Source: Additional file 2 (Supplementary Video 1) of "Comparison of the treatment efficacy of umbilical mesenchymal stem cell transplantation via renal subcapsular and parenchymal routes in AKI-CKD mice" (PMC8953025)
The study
The authors mix mesenchymal stem cells (MSCs) into a collagen I matrix, inject them under the capsule or into the tissue of mouse kidneys injured by ischemia/reperfusion, and compare the two routes.

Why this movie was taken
It is part of the in vitro description of the cell and collagen mixture before transplantation; no kidney tissue or injury is involved. MSCs carrying red fluorescent protein (RFP, red; marks the cells) were detached with trypsin, mixed with rat tail collagen I and kept at 37 °C in a 96-well plate in a high-content imaging system. The collagen itself is not labelled. The study uses human umbilical cord MSCs; the RFP cells were bought separately and their donor source is not stated. Single panel, one field. The paper gives one picture every 20 min for 84 h; the frames shown carry no clock or scale bar.

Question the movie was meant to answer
What do MSCs do over time in a collagen matrix, in shape and in number?

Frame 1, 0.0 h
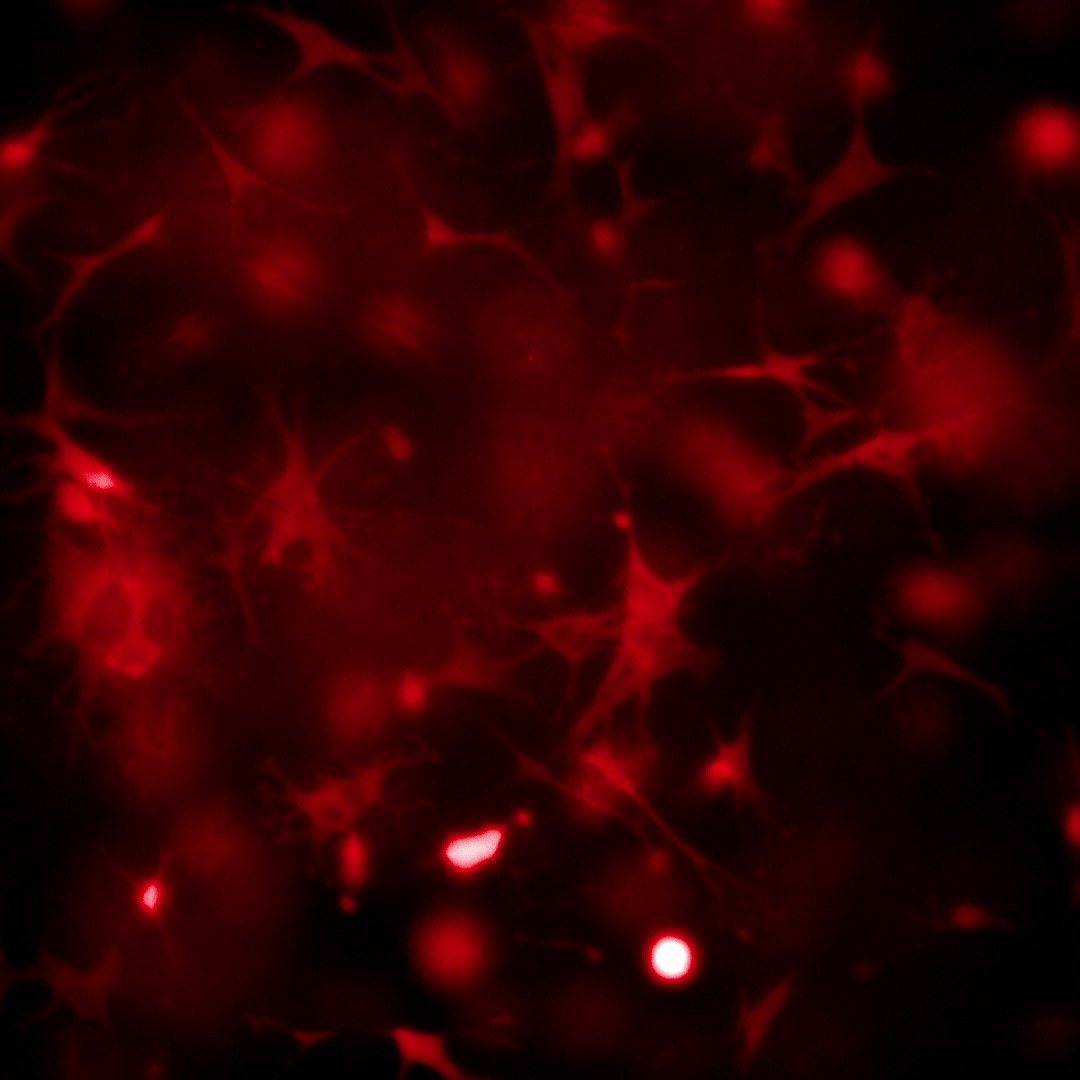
These are mesenchymal stem cells suspended in a collagen I gel, with cytoplasmic RFP outlining each body and process while the fibres stay invisible. Trypsin cuts surface adhesion proteins and leaves the cells round. In other collagen cultures, mesenchymal cells then grip the fibrils through integrins such as α2β1 and α11β1, push out actin-driven protrusions and pull on the matrix with actomyosin, so they spread, migrate and remodel it. The experiment asks how far these cells elongate, move and multiply over days in such a gel.

Here most in-focus cells have already recovered from detachment: they are spindle-shaped or stellate, with several long, tapering, branched processes reaching into the gel, and some touch or overlap neighbours. Since newly trypsinised cells should be round, the first frame probably comes hours or more after mixing. The cells are not uniform, though. A few are compact and intensely RFP-bright, including one smooth sphere, which could be unspread, preparing to divide or dying; later frames may separate these. One large cell has rounded RFP-poor areas, perhaps nuclei or vacuoles. Hazy bodies are cells at other depths, so cells drifting through focus could mimic a change in number.

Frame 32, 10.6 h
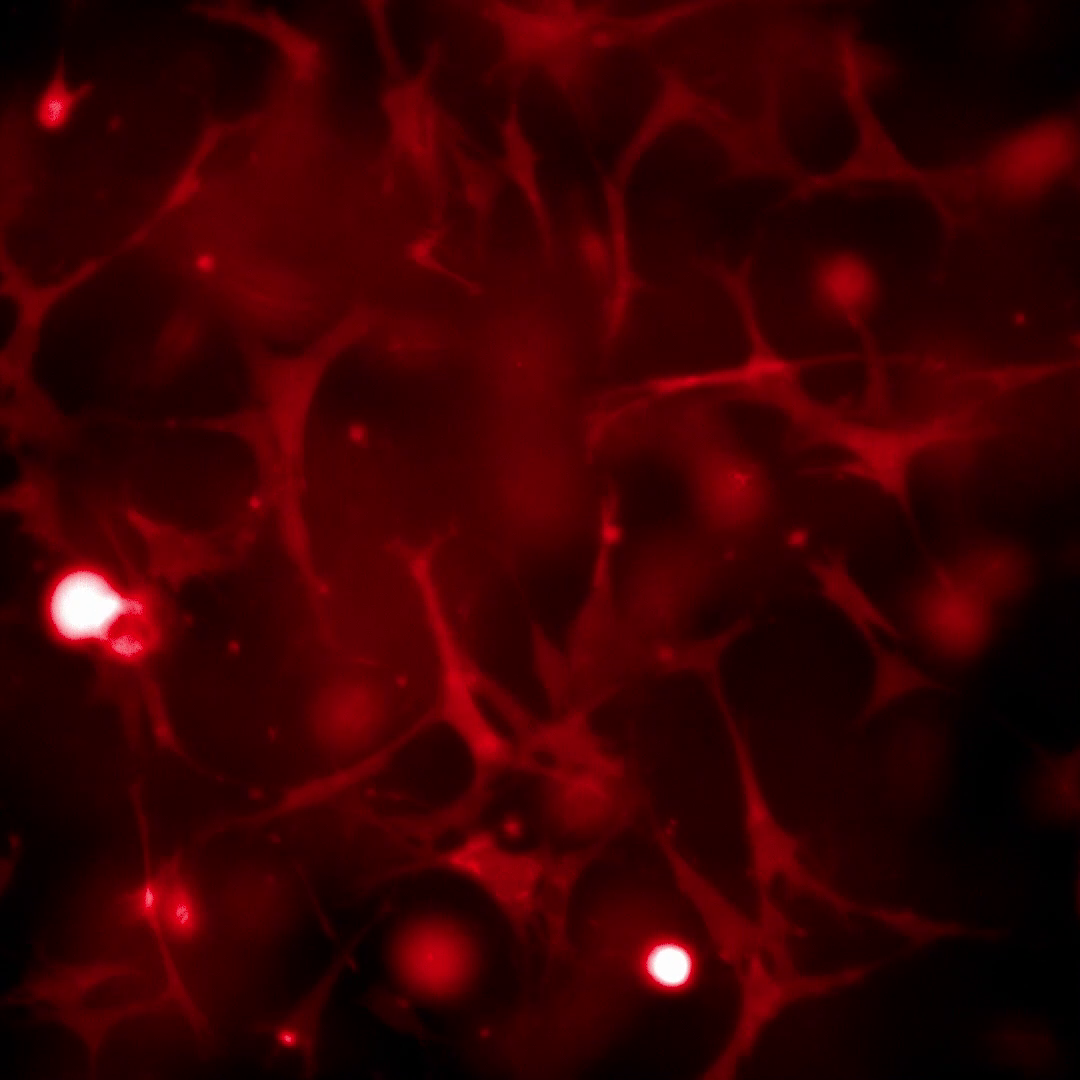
The spread MSCs are trading short, spiky processes for longer arms, and they are already dividing. The stellate cell left of centre has become a long, tapered spindle, and others now meet tip to tip in a loose network, as expected if actin protrusion and actomyosin pulling act along collagen fibrils, though neither is labelled. At least five cells also contracted into a compact RFP-bright body, became two bodies and respread. Near the top, a spindle was oval at 2.0 h, two equal touching spheres at 2.4 h and two spread cells by 2.7 h; another by the left edge rounded at 7.2 h and split at 8.2 h. In other cells, mitotic entry dismantles integrin adhesions, which causes such rounding (PMC9106588).

The large cell with RFP-poor areas took another path. It collapsed into a dense body within about 20 min, stayed so for 5 h, was covered in blebs by 5.5 h, and from 6 h inflated one smooth sphere joined to a dimmer remnant with dark holes. Such unequal, prolonged blebbing suggests death, though no death marker confirms it.

The isolated bright sphere has stayed round for 10.6 h, far longer than mitosis, so it is probably unspread or dying. The compact body near the lower centre, by contrast, respread as a single stellate cell between 3.4 and 3.8 h.

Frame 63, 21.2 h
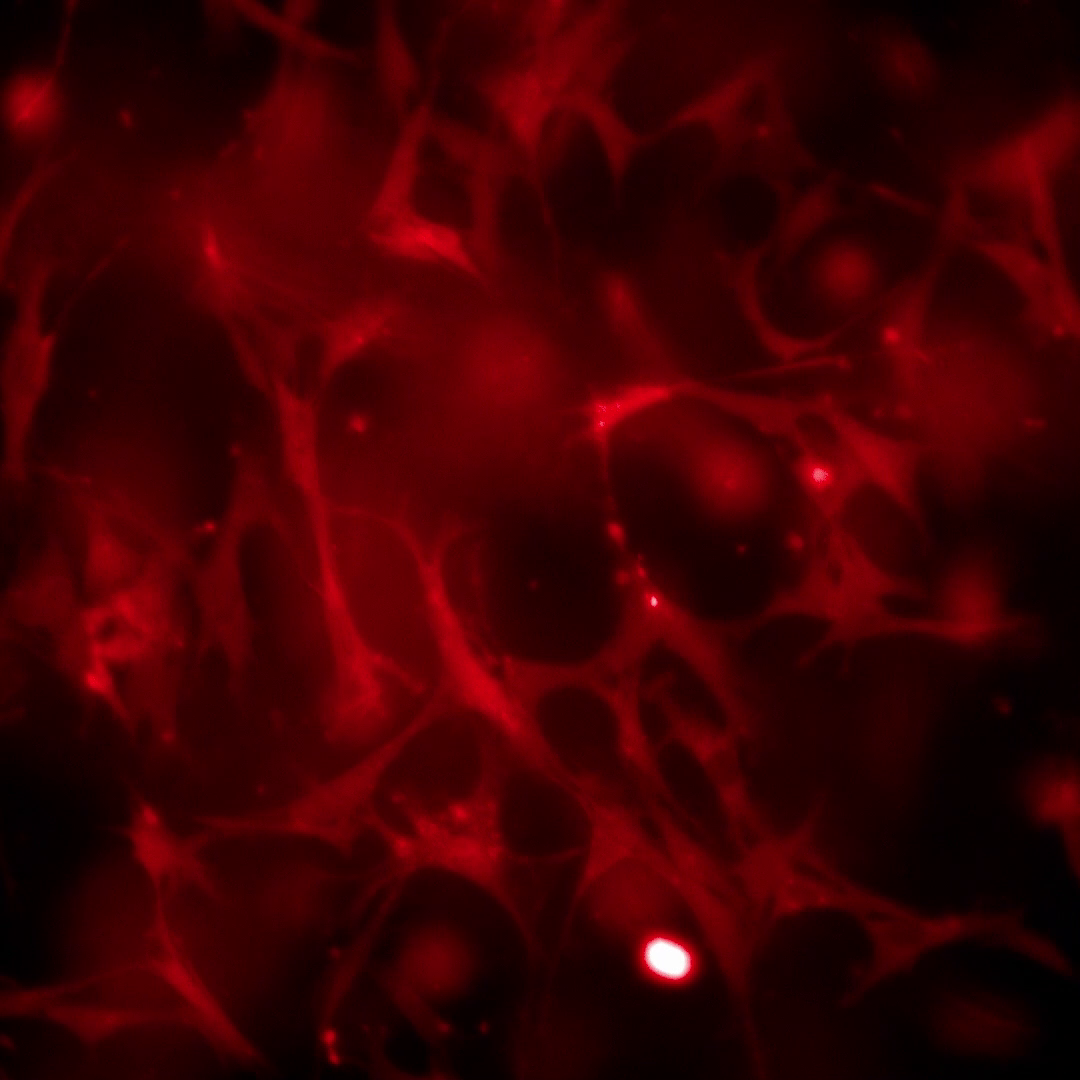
The MSCs are still elongating and linking into a network while several divide. A spindle-shaped cell in the lower right contracted at 19.1 h and was an intensely RFP-bright oval at 19.5 h, with thin processes still attached. By 19.8 h it was two elongated bodies drawing apart along its old axis, and by 21.2 h both had spread. In other cells, daughters respread along retraction fibres that keep the mother's outline (PMC7614879); the retained processes probably did the same here. Just before, a cell at the lower edge went from an oval at 18.4 h to two touching bodies at 18.8 h, and one left of centre split at 15.4 h.

By contrast, the persistent bright cell merely becomes oval and turns, still unspread. The blebbing cell's bright sphere vanished between 10.6 and 10.9 h, leaving a faint haze and the ring-shaped remnant in place. Loss within one 20 min step is too fast for respreading and fits a membrane rupture that released its RFP, so death is now likely. The spread material around the ring is probably neighbouring cells.

Bright beads along the thin strand between two central cells are probably remnants of a thinning, retracting process.

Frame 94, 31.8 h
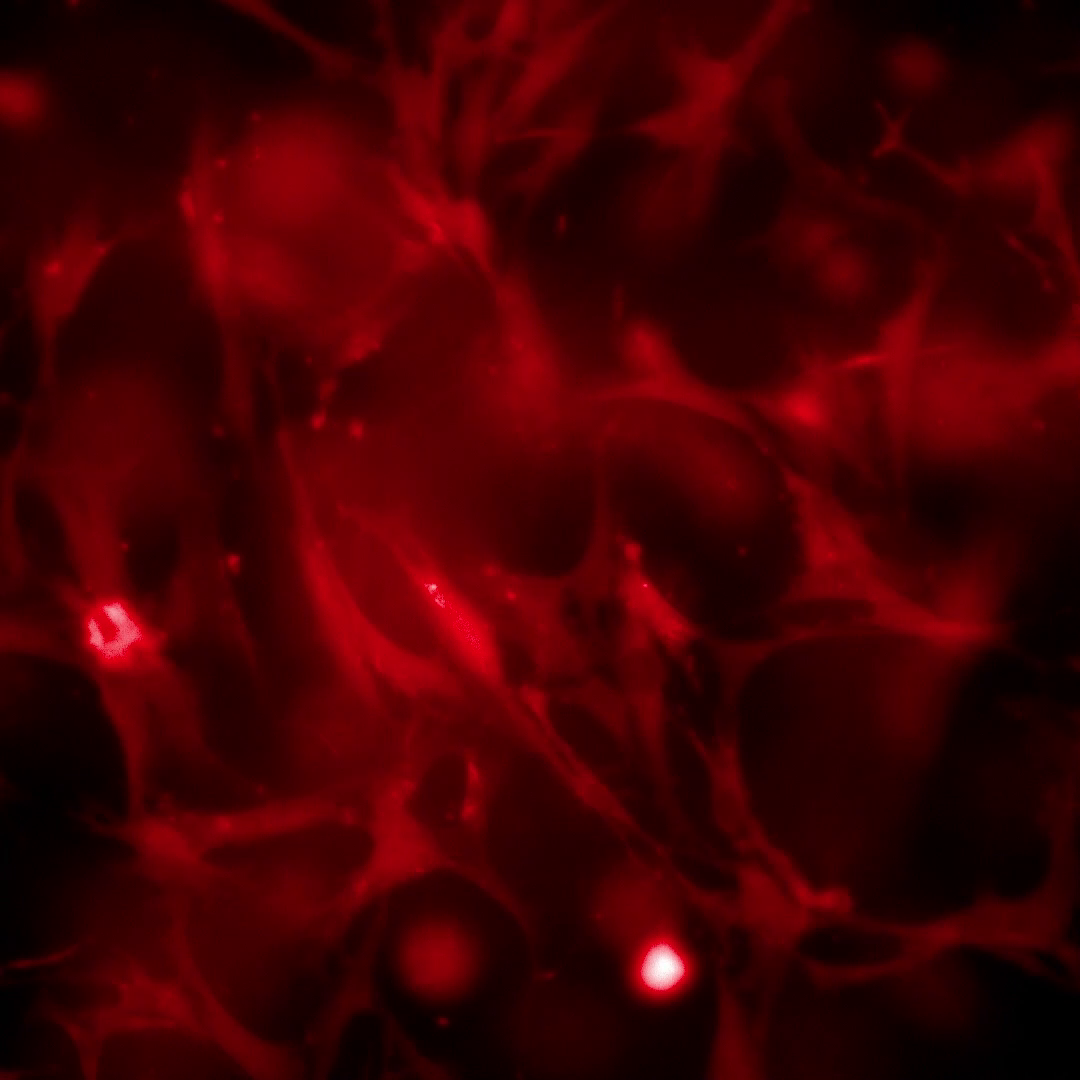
An MSC has crawled along the beaded strand between the two central cells. Its arm above the strand shortened and thickened by 24.6 h, became a compact, RFP-bright body by 26.6 h, then slid down the strand to join the lower cells by 31.8 h. The strand was therefore more likely a leading process or migration track than the retracting remnant I proposed. Integrin grip ahead and actomyosin contraction behind would probably drive this movement.

Division continues around it. In the lower right an oval at 24.9 h was two touching spheres at 25.3 h and had respread by 25.6 h; another cell split at 28.3 h near the lower-left corner. Beside the unspread cell, a long spindle rounded at 29.7 h, with beaded fibres still marking its old length, and became two bodies in line at 30.0 h, then two thin spindles along the same axis.

Neighbouring central spindles have come to lie closer and more parallel, and cells arch around wide RFP-poor spaces, a shape that in other cultures forms between anchored points under tension.

The ring-shaped remnant brightened and condensed from 26.6 h, as a dying or engulfed cell might. The isolated bright cell looked two-lobed from about 24 to 29 h but never separated, far too slow for cleavage.

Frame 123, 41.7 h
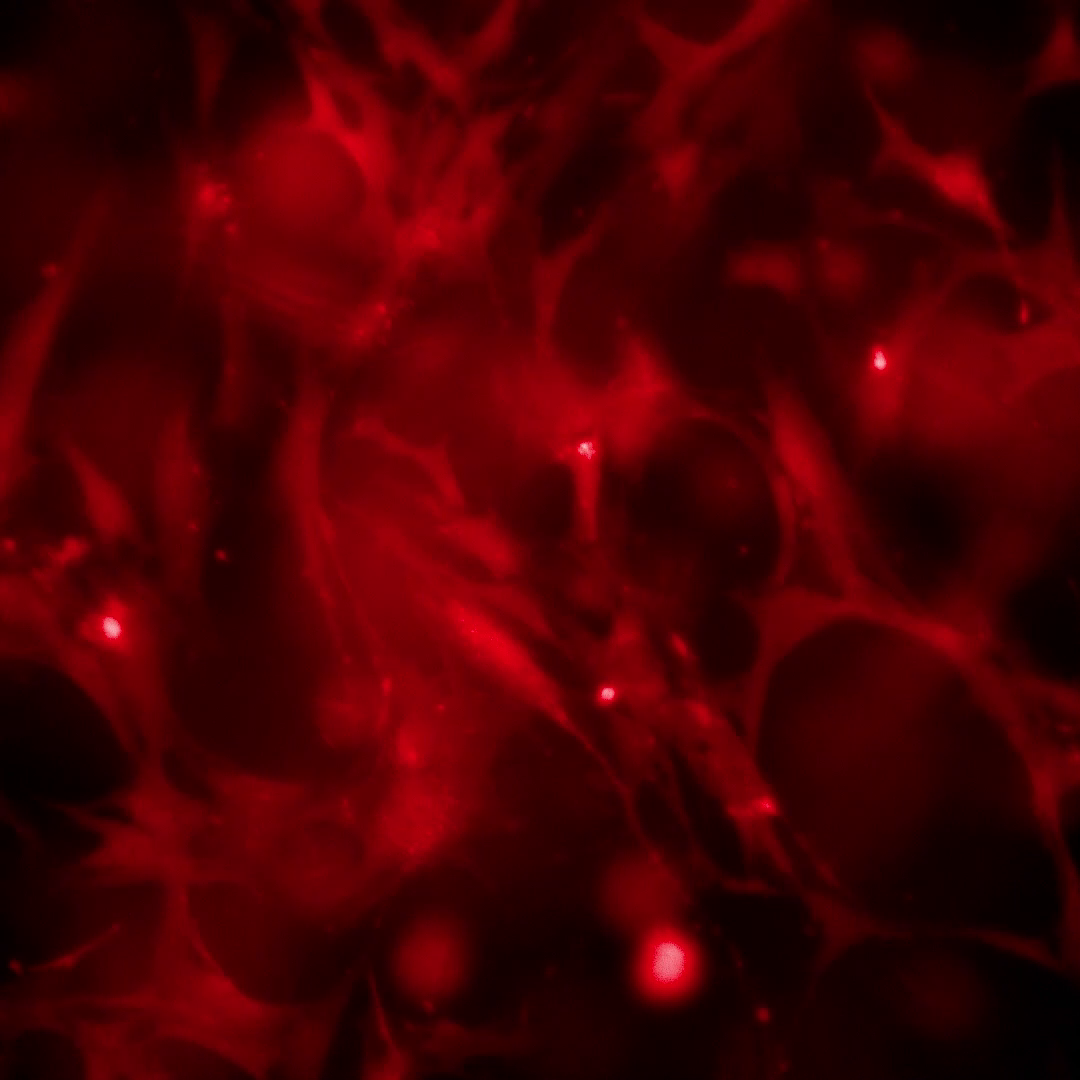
The MSCs keep crawling and pulling on their network. The bright, speckled cell that crawled down the central strand has turned round: it paused compactly at the lower end from about 33 h, pointed a tapered front back up from 34.8 h, and by 41.7 h was a short rod reaching the upper cells, clear of the group below. The same cell thus reversed its polarity and used one route both ways, so the route is probably a guide, perhaps aligned collagen, rather than a one-way pull. On the lower right, cells now arch around a nearly circular RFP-poor space, as if under tension or bending around an obstacle.

Division goes on. Below the lower-right cells a body rounded at 32.4 h and was two touching bodies at 32.8 h, and the bright body at the top at 33.5 h became two in line at 33.8 h. The bright body in the upper right at 39.6–40.0 h is different: a cell already visible as a blur beside a thin branched neighbour came into focus on that neighbour's strand, then spread along it as one cell by 41.7 h, so this is probably attachment rather than mitosis.

The ring-shaped remnant broke up from 33.5 h and shrank to a small bright spot, strengthening the case for death. Similar small specks elsewhere are probably cell fragments.

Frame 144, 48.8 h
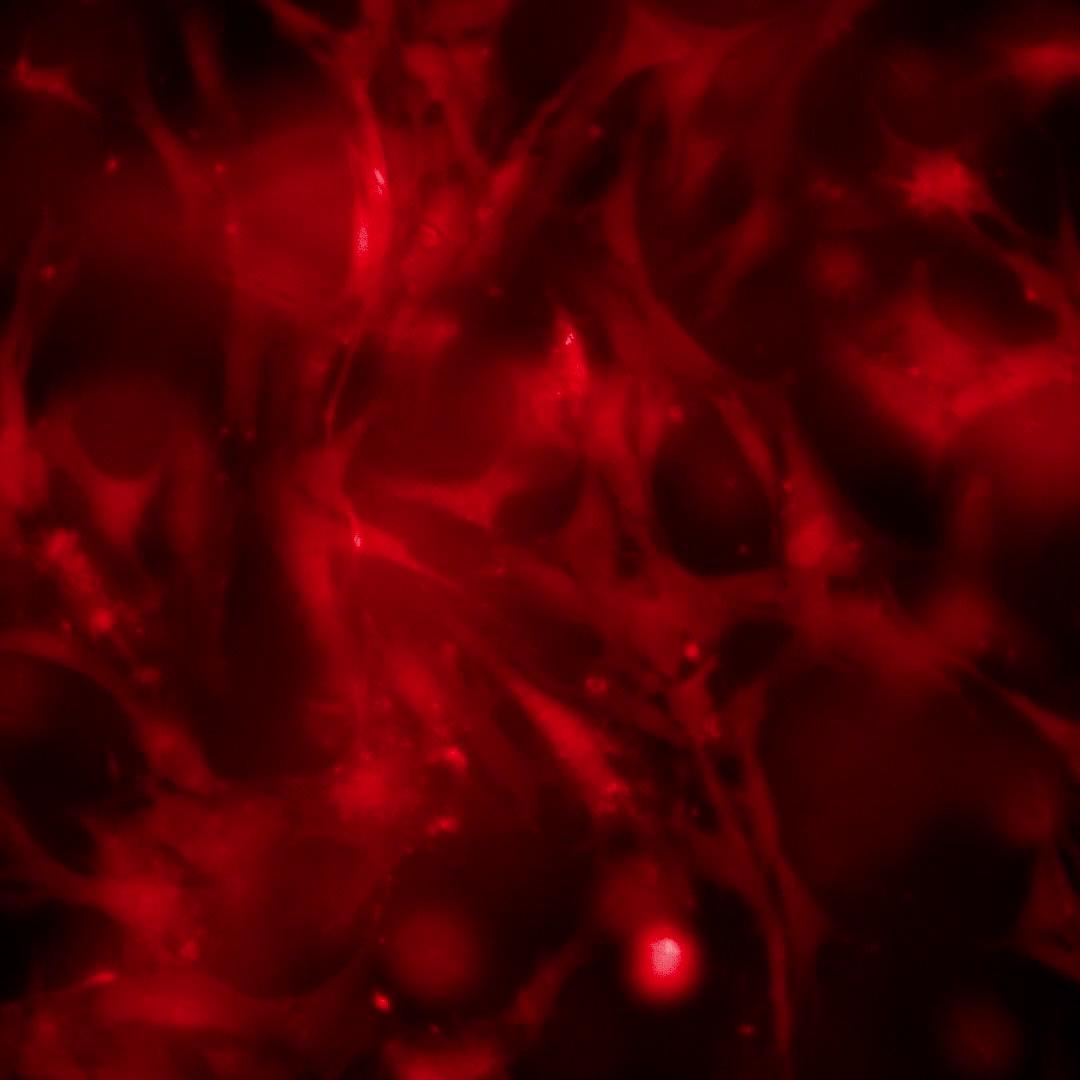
The MSCs are rewiring their network by crawling and multiplying within it. The rod-shaped cell carried its speckled front into the upper group, drawing out its rear into a thin tail by 45.1 h. Neighbours meanwhile extended around the smaller central RFP-poor space, closing its rim by about 46 h. A speck inside hardly moved, so if it sits in the gel, cell rearrangement explains this better than large local gel displacement. The larger lower-right arch lost much of its lower and right rim, so such arches are temporary and may follow shifting tension.

Three divisions are clear. A cell below the rod rounded at 42.0 h and was two bodies at 42.7 h. A large, flat cell on the right drew in at 46.4 h, stayed a bright ball until 47.1 h, was two-lobed at 47.5 h and had flattened again by 48.5 h. On the left a broad spindle was round at 48.1 h and two separate bodies at 48.5 h; both have already lost their brightness, as daughters do when they spread thin.

The newcomer in the upper right is now broad and spiky, still one body.

A tiny bright body beside the central spindle faded to a faint ring after 46.8 h, probably a fragment losing RFP through lysis or uptake. The isolated round cell remains unspread.

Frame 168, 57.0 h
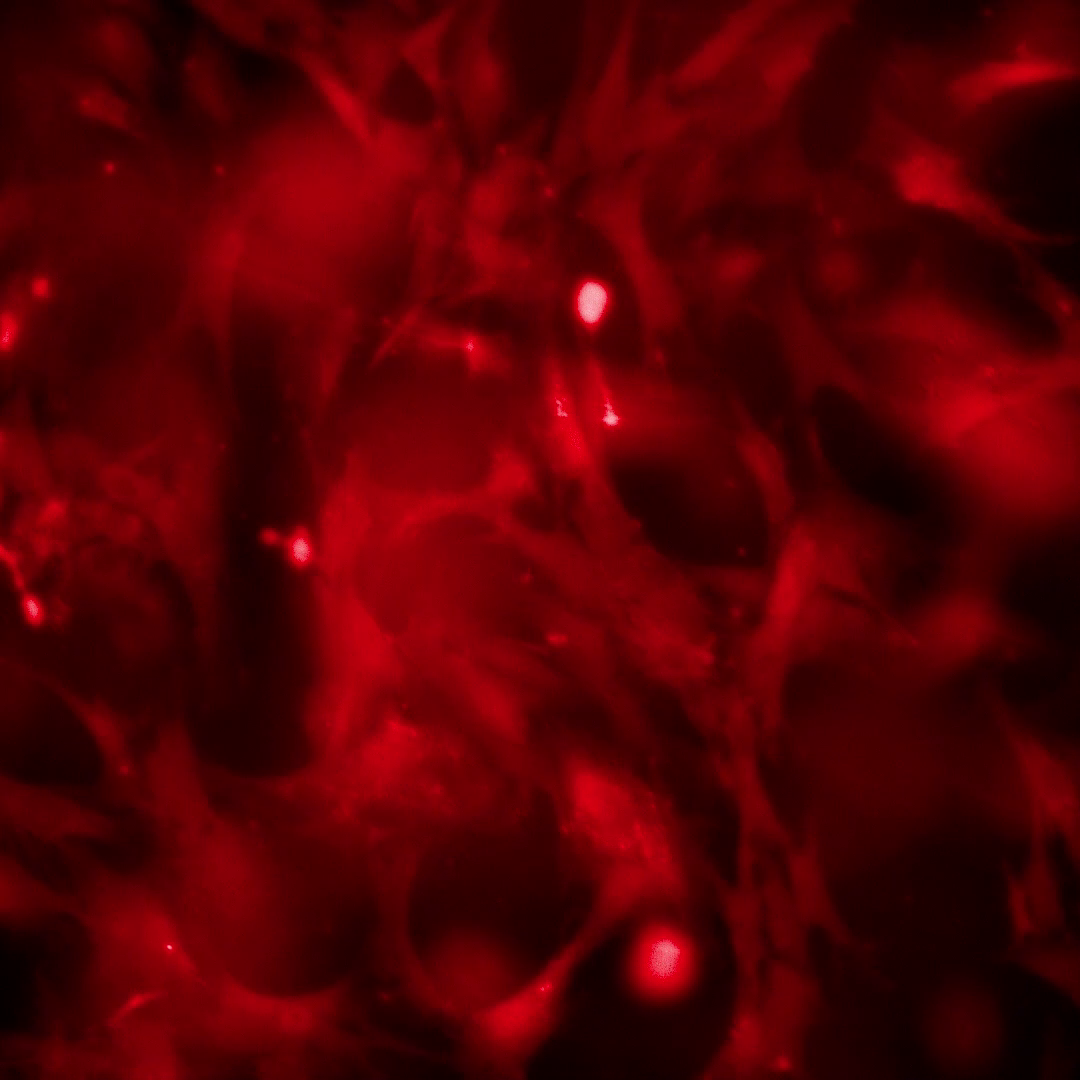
The MSCs are dividing often within the network. Near the top a cell rounded at 51.2 h, slid upward and was two bodies at 51.9 h. Beneath the central RFP-poor space another was an oval at 51.6 h and two bodies at 51.9 h, spreading by 52.2 h. On the left, beside the old cell remnant, a long-tailed spindle became a bright oval at 55.7 h and two flattening cells by 56.0 h, each then showing an RFP-poor oval, probably a re-formed nucleus. A separate elongated bright body next to it had dimmed and spread over the remnant by 55.0 h; whether it divided is unclear.

Other cells are still compact at 57.0 h. A spindle at the edge of the left-hand dark gap rounded at 56.3 h and is now two unequal bodies, probably daughters, while a body at the far left with a thin tail belongs to a different cell.

Beside the speckled central cell, a neighbouring spindle rounded between 56.7 and 57.0 h into an intensely RFP-bright oval, leaving what is probably a retraction fibre with a bright tip. That fits mitotic entry, though interphase cells losing adhesion can round with similar fibres (PMC10165398).

The upper-right spiky cell drew out a tail and stays one body. A new arch tightened beside the unspread round cell, so network remodelling continues.

